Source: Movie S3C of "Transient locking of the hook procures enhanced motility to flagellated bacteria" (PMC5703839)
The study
The authors film fluorescently labelled flagellar filaments of swimming bacteria in soft agar and in a liquid crystal, to study how cells change direction in restrictive environments.

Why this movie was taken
It belongs to the liquid crystal series, where movement is confined to one line, which simplifies analysis. The cell is Salmonella strain EM800, which has a normal motor but only one flagellum, in about 12 wt% disodium cromoglycate. The filament protein FliC carries a cysteine labelled with an Alexa Fluor dye (546 or 488); the filament is displayed in green. Filament shape (pitch and diameter) is used to infer whether it turns counterclockwise or clockwise. In a related figure a red dot marks the filament base; the red mark here is probably the same. The inset with a circular arrow at lower left probably indicates rotation direction, but the available text does not explain it. Single panel; printed clock 0.00 to 6.42 s, about 0.03 s per frame (2 ms exposure). No scale bar is visible in the frames seen.

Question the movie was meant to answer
How do the filament's shape and position, and the cell's movement, behave over time, particularly around any change in motor rotation direction?

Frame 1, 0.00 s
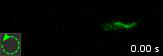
The system is a Salmonella cell driven by a single flagellum: a rotary motor in the envelope, powered by ion flow, turns a flexible hook and a long helical filament of FliC subunits. Only the dye-labelled filament is designed to be seen. In other work, counterclockwise rotation keeps the filament in its left-handed "normal" form, which pushes the cell body ahead. A switch to clockwise, triggered when CheY-P binds the motor, can reverse the thrust or twist the filament into right-handed forms of shorter pitch, such as curly. With one flagellum there is no bundle to come apart, and the liquid crystal confines the cell to travel along one line, so the experiment can ask how one motor's switching changes filament shape, filament position and travel.

At 0.00 s the filament lies extended along one axis in a long, shallow wave, with roughly one turn resolved. That fits the normal form and so probably counterclockwise rotation, although without a scale bar I cannot measure its pitch. The arrow inset seems compatible, but its sense is hard to read. The dim, diffuse signal beyond one end is possibly the cell body or out-of-focus filament. No base mark is clear, so polarity and swimming direction remain open from this single frame.

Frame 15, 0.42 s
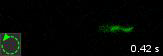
The motor keeps turning the flagellum without switching. The filament's crests travel steadily from the dim end toward the free tip and reappear about every 0.13 s (mid-filament crest at 0.06 s, crest near the tip at 0.09 s, trough with upturned tip at 0.12 s), while its length and long, shallow wave are retained. This is what a rigid helix looks like as it rotates, rather than a change of helical form, so the FliC lattice probably stays in the normal state. A wave running from base to tip is what a left-handed helix turned counterclockwise should send out. The inset is unchanged too. About four frames cover each apparent turn; a much faster rotation that skips whole turns between frames cannot be excluded, but a turn rate near 8 per second would be reasonable in such a viscous medium.

The cell creeps toward its dim end by about a tenth of its total visible length, and the diffuse signal keeps its place ahead of the filament without waving with it. That favours it being the cell body, pushed by the filament behind. The cell also shifts sideways by a similar amount, so part of this motion could be drift.

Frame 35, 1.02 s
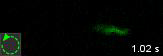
The motor probably continues counterclockwise, and the cell keeps advancing slowly with its dim end leading. Between 0.42 and 1.02 s the filament's free tip and the diffuse signal shift together in that direction by about a fifth of the bright filament's length. This axial progress now exceeds the sideways shift, so thrust along the liquid crystal's line explains it better than drift alone, although the filament also tilts slightly.

The helix keeps its long wave while crests go on sliding toward the free tip, about eight times per second as sampled: a mid-filament crest at 0.57 s is near the tip at 0.60 s, gives way to a trough with an upturned tip at 0.63 s, and the same series repeats from 0.69 s. That is the direction expected of a filament that pushes a body ahead of it.

At 1.02 s the tail is fainter and smeared, probably because it is leaving the focal plane. With the inset unchanged, nothing indicates a switch or a change of FliC form.

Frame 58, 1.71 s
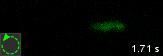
The motor probably still turns without switching, and the cell keeps moving at much the same slow pace. Between 1.02 and 1.71 s free tip and leading end advance together by about a seventh of the visible length, only slightly slower than before, so there is no stall. The sideways shift is now back the other way: the cell meanders across the line while its progress along it stays steady, which is more like propulsion than drift.

The flagellum leaves the focal plane, and the filament blurs into a broad, even band. A trough and an arch can still be made out at different moments, consistent with continued rotation, but a subtle change of FliC form could be missed. The inset is unchanged and the signal keeps its length.

The leading end now looks nearly as bright as the rest, mainly because the blurred filament has dimmed, so this does not count against it being the cell body.

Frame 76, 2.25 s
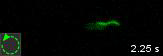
The motor probably keeps turning counterclockwise, and the cell continues its slow advance at the same pace. Both ends shift toward the leading end by about a seventh of the visible length between 1.71 and 2.25 s. A smaller sideways shift and a slight tilt persist.

As the flagellum comes back into focus, its helix is readable again, with crests moving out to the free tip: an arch at 2.07 s, a trough with upturned tip at 2.16 s and a crest near the tip at 2.25 s. The long, shallow wave returns much as before, so FliC probably stayed in the normal form while blurred, though a brief excursion cannot be excluded.

Once in focus, the filament stands out as a sharp wave behind a dim, wider patch that does not wave with it. That patch is probably the cell body, faintly labelled, with the filament trailing behind.

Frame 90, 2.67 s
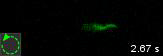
The motor probably keeps turning the flagellum counterclockwise, pushing the cell slowly in the same direction with no reversal. The free tip and diffuse leading end both advance by about an eighth of the visible length, at least as fast as in the previous interval.

The in-focus filament alternates between a crest near its tip (2.25, 2.40, 2.52 and 2.67 s) and a trough with an upturned tip (2.31, 2.46 and 2.61 s). In the frames between, each crest can be followed from mid-filament out to the tip, one apparent turn about every 0.13 s. Because the same long wave returns each time, FliC probably stays in the normal form. The inset is unchanged.

The trailing filament moves sideways while the leading portion barely does, so the two become better aligned by 2.67 s. That looks more like the flagellar axis realigning than whole-cell drift, perhaps guided by the liquid crystal. The leading portion shows no wave at any phase of the helix, which supports its being the cell body rather than defocused filament.

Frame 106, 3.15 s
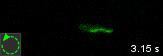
The motor probably continues turning counterclockwise, and the cell advances in the same direction without stalling or reversing. The free tip moves forward by a little over a tenth of the visible length, fairly steadily, and the diffuse leading end follows the same course.

The filament keeps cycling through its phases: a crest near the tip at 2.82 and 3.06 s, a mid-filament crest at 2.91 and 3.15 s, and a trough with an upturned tip at 3.00 s. At 3.15 s its wave is sharper but flatter. With no clear, lasting shortening of its pitch and the inset unchanged, I would not read this one frame as a change of FliC form.

The trailing filament now lies to one side of the leading patch, so the realignment I described at 2.67 s did not last; the flagellar axis probably wobbles, perhaps through the flexible hook. The leading patch looks faint, wide and rounded beside the sharp filament, as a weakly labelled cell body would.

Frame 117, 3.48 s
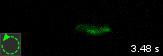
The motor probably continues counterclockwise, with the flagellum still pushing the cell slowly in the same direction. The free tip advances by only about a twentieth of the visible length, slower than in the previous interval. The diffuse leading end moves about as far, within the softness of its edge.

The filament repeatedly exchanges a mid-filament crest (3.15, 3.30 and 3.42 s) for a trough with an upturned tip (3.21, 3.36 and 3.48 s), still about one apparent turn every 0.13 s. The flatter wave at 3.15 s was therefore just one phase of rotation, and FliC probably stays in the normal form. By 3.48 s the trough is blurred, probably by defocus, so a subtle change of form could be missed, but the inset is unchanged and travel has not reversed.

The leading patch blurs together with the filament and looks less rounded. It still does not wave as the helix turns, so it remains best read as the cell body.

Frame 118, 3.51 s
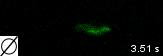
The filament as a whole has probably stopped turning. The authors' inset changes from the circular arrow to a struck-through circle, which most likely means no rotation. The flagellum fits that reading: it holds nearly the same trough with an upturned tip, although until now its wave had moved on by about a quarter of a turn from one frame to the next. Neither the free tip nor the hazy leading end advances measurably. The filament's length and long wave are also retained, so FliC probably remains in the normal form, with no sign yet of the shorter-pitched helix that clockwise torque can produce.

A single unchanged pair of frames is still thin evidence; a trough that persists would be much stronger. The motor itself is not seen, so it may have stopped, or may be turning while the long filament resists.

In other work, motors pause briefly around switching, often when CheY-P is bound, so this may precede a reversal. A stall caused by drag from the liquid crystal is also possible.

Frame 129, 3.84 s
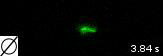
The flagellum is drawn in and packed against the cell body, probably by torque from a motor that has switched to clockwise. Between 3.51 and 3.84 s the free tip moves steadily toward the leading end, about five times faster than the earlier swimming, while that end hardly moves. The visible length falls to a little over half, and the signal over the body becomes thicker and about twice as bright, as expected if more filament is packed there.

The trough persists to about 3.60 s, then a crest next to the body with a slope down to the tip remains as the tip retracts. The repeated exchange of crests and troughs has stopped, so the distal filament is probably not spinning freely. A base wound clockwise while the tip is held by drag could convert FliC to a curly or coiled form from the base outward; compaction at the body favours a base there. The authors' inset still shows the struck-through circle and no clockwise arrow, so the switch is a guess. In swarming E. coli, filaments can also roll to the other end of a jammed cell with no motor switch and no change of form (PMC7326100). Tilting into depth could shorten and brighten the filament too, though confinement makes that less likely.

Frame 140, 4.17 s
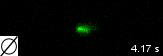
The packed filament probably slides along the cell body to its leading side. The compact flagellum hardly changes from 3.84 to 3.96 s, keeping its crest and sloping tip. From about 4.02 s the bright signal retreats further at the tip side and, after 4.05 s, pushes out at the leading side by about a sixth of its 3.84 s length. The dim signal that used to lie ahead of the filament is no longer visible there. Instead, a faint, wide patch appears behind the bright one, where it keeps a nearly constant rear edge. If this patch is the cell body, the filament has moved across it while the body stayed almost in place.

By 4.17 s most of the signal is a short, thick patch with no visible long wave. FliC has therefore probably left the normal form along much of the filament for a compact curly or coiled one, or the filament is folded against or wrapped around the body; defocus could also thicken it. A right-handed helix turned clockwise could also push the whole cell ahead, but the steady rear edge of the faint patch argues against much travel. The struck-through inset persists.

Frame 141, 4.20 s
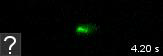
The flagellum stays compact, and its rotation can no longer be read. Over this 0.03 s the leading end stops advancing and the brightest signal remains a short, thick patch, with the dim haze of the probable cell body behind it. The patch changes length by no more than neighbouring frames vary. With no countable wave, neither pitch nor handedness can be measured, so a curly or coiled FliC form, filament packed around the body, and filament tilted out of focus all remain possible.

The authors' inset changes from the struck-through circle to a question mark, probably because the filament may be turning again but its sense cannot be told. The clockwise torque I proposed for the compaction therefore remains a guess. A helix re-emerging with a shorter pitch would support it; the old long wave returning would favour a temporary rearrangement.

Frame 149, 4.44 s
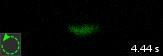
The flagellum has probably begun to unfold again, with rotation resuming. From 4.20 to 4.35 s the signal's leading edge creeps forward; between 4.35 and 4.41 s it moves out faster, while the trailing edge hardly moves. The signal becomes about half as long again, and its bright leading spot gives way to a dimmer, more even band, as expected if packed filament is spreading out.

By 4.44 s the band forms a shallow trough with raised ends, which hints at a long-wave, normal-like FliC form, but too little is resolved to measure pitch. The authors' circular arrow returns, counterclockwise as drawn, so they again assign a rotation sense.

Growth on the leading side, rather than back toward the old tip, suggests the filament is now extending from the opposite side of the cell body, whose dim signal stays behind. Tilting back into the focal plane could also lengthen it. Later travel away from this new end would support a flipped, pushing filament.

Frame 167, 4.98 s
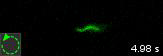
The cell has reversed: its flagellum now extends from the opposite side of the body and pushes it back the way it came. The sharp, waving free end lies where the filament extended around 4.4 s, the dim haze of the body lies on the other side, and both move together by about a quarter of the visible length, opposite to the course before 3.5 s. Because the haze leads and the free tip trails in both directions, the cell changed direction by moving its filament from one side of the body to the other.

The motor is turning again, probably counterclockwise. The filament comes back into focus from about 4.53 s, and crests run from the body toward the new free tip, one apparent turn about every 0.1 s. About one turn of an open wave of similar length to the original is resolved, so most of the FliC has probably returned to a normal-like form. This weakens the idea of a lasting curly transformation. The circular arrow agrees with restored rotation. Travel is about one and a half times faster than the original course, and the apparent turn rate is somewhat higher too, although sampling could hide the true rate.

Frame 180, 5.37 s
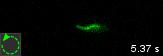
The flagellum briefly all but stops turning, and the cell stalls with it. From about 5.01 to 5.19 s the wave stays almost frozen, with a crest near the sharp end and a trough beyond it, where the helix had been turning about once every 0.1 s. The cell, which had been moving steadily, makes almost no progress at the start of this pause. The inset still shows rotation, so the authors did not mark this as an arrest.

From 5.22 s the wave runs again: a trough with an upturned tip, a mid-filament crest at 5.25 s, a crest near the sharp end at 5.31 s and the trough again by 5.37 s, once more moving toward the free tip. About one turn of open wave persists throughout, supporting a normal-like FliC form. The cell remains much slower than before, gaining only a few percent of the visible length in all.

The simplest reading is that travel fell because rotation did, through a dip in motor torque or a brief catch of the filament in the liquid crystal; a brief pause of the motor is also possible. A frozen phase could arise from sampling if the helix made exactly whole turns between frames, but the coincident stall makes that unlikely.

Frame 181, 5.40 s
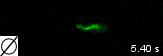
The filament as a whole has probably stopped turning again. The authors' inset changes from the circular arrow back to the struck-through circle. The flagellum agrees: it keeps the same trough with an upturned sharp end, where a rotating helix would have moved on by about a quarter of a turn, and neither end moves measurably. Its length and open wave are also retained, so FliC has probably not yet left the normal-like form. The wave looks slightly flatter, but by no more than neighbouring frames vary.

One frame interval cannot prove a stop. The short freeze of the wave around 5.1 s may have been an earlier loss of torque leading up to this. At 3.51 s the same mark came just before the filament compacted, so a second switch of the motor may be beginning. If so, the sharp end should soon draw in with its wave frozen; a resumed exchange of crests would instead point to a brief pause.

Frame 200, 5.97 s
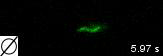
The flagellum has probably undergone a short, reversible rearrangement, milder than the one after 3.51 s. After a last partial turn by 5.46 s, the sharp end draws in by roughly a quarter of the visible length until about 5.70 s, while the filament next to the body bends into a tight hook. This U-like shape hardly changes through 5.88 s, so the filament as a whole is probably not spinning, as the struck-through inset suggests. By 5.97 s the sharp end has sprung back almost to its starting position and an open wave has returned.

The tight curvature beside the body fits a base there, where a brief clockwise torque could put proximal FliC into a coiled-like form; buckling or folding around the body is also possible. Fast recovery could mean that this torque ended. The filament never passes to the other side of the body, and the cell makes no clear net progress, so a reversal of travel is not shown. The new phase hints at renewed rotation, but one frame cannot establish it.

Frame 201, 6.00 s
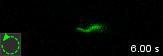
The motor has probably resumed turning the flagellum, most likely counterclockwise. Within 0.03 s the filament changes phase: the crest near its sharp end at 5.97 s is replaced by an upturned tip leading into a trough, with a crest toward the hazy end. Both ends stay in place, so this looks more like a helix turning than further unfolding, although elastic recoil after the hook released could also reshape the wave. The authors' inset agrees, returning from the struck-through circle to the circular arrow, again apparently counterclockwise as drawn. This strengthens the hint of renewed rotation at 5.97 s.

About one turn of open wave is visible, so most FliC has probably regained a normal-like form, and the tight bend at the hazy end is no longer evident. If the motor did briefly switch or stop, the effect on the filament lasted about 0.6 s. No net travel is measurable yet, so whether the cell keeps or reverses its course remains open.

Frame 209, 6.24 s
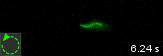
The motor is now turning steadily, which confirms the restart suggested at 6.00 s. The filament passes through a regular series: trough with upturned tip (6.00 s), mid-filament crest (6.03 s), crest near the sharp end (6.09 s). The same series repeats from 6.12 s, and the trough returns at 6.24 s. About one turn of open wave survives every phase, so most FliC is probably back in the normal-like form, and the inset still marks rotation.

The apparent cycle is about 0.12 s, close to the rate before the first arrest, though it may be aliased. Crests slide toward the sharp end, as they did before both arrests and as expected if a pushing filament trails there.

The cell moves slowly but steadily with its hazy end leading, by about a tenth of the visible length. A similar sideways shift means drift could contribute. This matches its course around 4.5–5.0 s, so the brief arrest after 5.40 s has not reversed travel, which fits a transient pause or switch.

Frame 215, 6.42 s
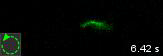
The motor keeps turning the flagellum to the end of the movie, probably counterclockwise, and the cell keeps moving slowly with its body leading. Crests slide toward the sharp end, from mid-filament (6.27 s) to the tip (6.33 s). The trough with upturned tip then returns at 6.36 s and a new crest follows by 6.42 s. This repeats the roughly 0.12 s apparent cycle, which may still be aliased. About one turn of open wave persists, so most FliC probably remains normal-like, and the inset still marks rotation.

The cell as a whole advances by several percent of its visible length in this short interval, about the same speed as just before and similar to its original course, but in the opposite direction.

Across the movie, rotation was marked as interrupted twice, each time with the filament compacting and then recovering its open wave. Only after the first did the filament come out on the other side of the body and travel reverse. That fits transient motor switches or pauses, but the clockwise torque and the exact position of the base remain unproven.

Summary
A rotary motor turns one long FliC helix, whose thrust pushes a Salmonella cell along the liquid crystal's line. From 0.00 to 3.48 s the filament kept a long, normal-like wave. Its crests ran from the body to the free tip about eight times per second as sampled, and the cell advanced slowly but fairly steadily with its dim, probably cell-body, end leading. From 3.51 s the filament stopped cycling. Its free tip drew in, and by 3.84 s the flagellum was packed against the body. From about 4.05 s the packed signal shifted to the body's other side, around 4.41 s it extended there, and by 4.53 s an open wave was returning.

The sharp end then lay on the opposite side of the body, and from about 4.5 s travel was opposite to the original course, at first about one and a half times faster. The cell had reversed by moving its filament to its other side. A short freeze of the wave around 5.1 s went with a stall. A second arrest (5.40–5.97 s) bent and shortened the filament but caused no reversal, and the cell resumed its new course to the end.

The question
Largely answered for shape, position and travel: open and trailing on one side (0.00, 2.67 s), compact (4.17 s), then open and trailing on the other side (4.98, 6.42 s). The cell's travel reverses with this swap. In both directions the wave is long and runs from body to tip, which fits counterclockwise pushing before and after, as the authors' arrow also marks.

The motor's switch is only inferred. The compact helix is too poorly resolved to give pitch or handedness, and the authors' inset marks stop or uncertainty, never clockwise. The dim leading patch does not wave with the helix, and companion movies show a labelled body in that place, so it is probably the body; the exact base is not seen.

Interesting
First, the filament seems to pass along the body before extending beyond it. It may coil and slide, fold, or wrap around the body under clockwise torque. Swarming E. coli can also reverse by rolling filaments to the other end without a motor switch or change of form (PMC7326100), but here the filament is clearly compacted. I am confident of the swap, but not of the route. Labelling body, base and filament separately, with faster three-dimensional imaging, would test it.

Second, the interruption of about 0.9 s ended in reversal, whereas the one of about 0.6 s did not. A minimum switch duration may be needed to carry the filament past the body. Two events make this tentative; many events, or clockwise intervals of controlled length, would test it.

Third, travel follows rotation. The cell moved only about 6–8% of one helical wave per apparent turn, and its one clear stall (around 5.0–5.3 s) began as the wave nearly froze. This suggests that uneven progress can come from the motor or filament slowing, not just from thrust lost to drag. The turn rate could still be aliased; high-speed filming of rotation and travel together would test it.

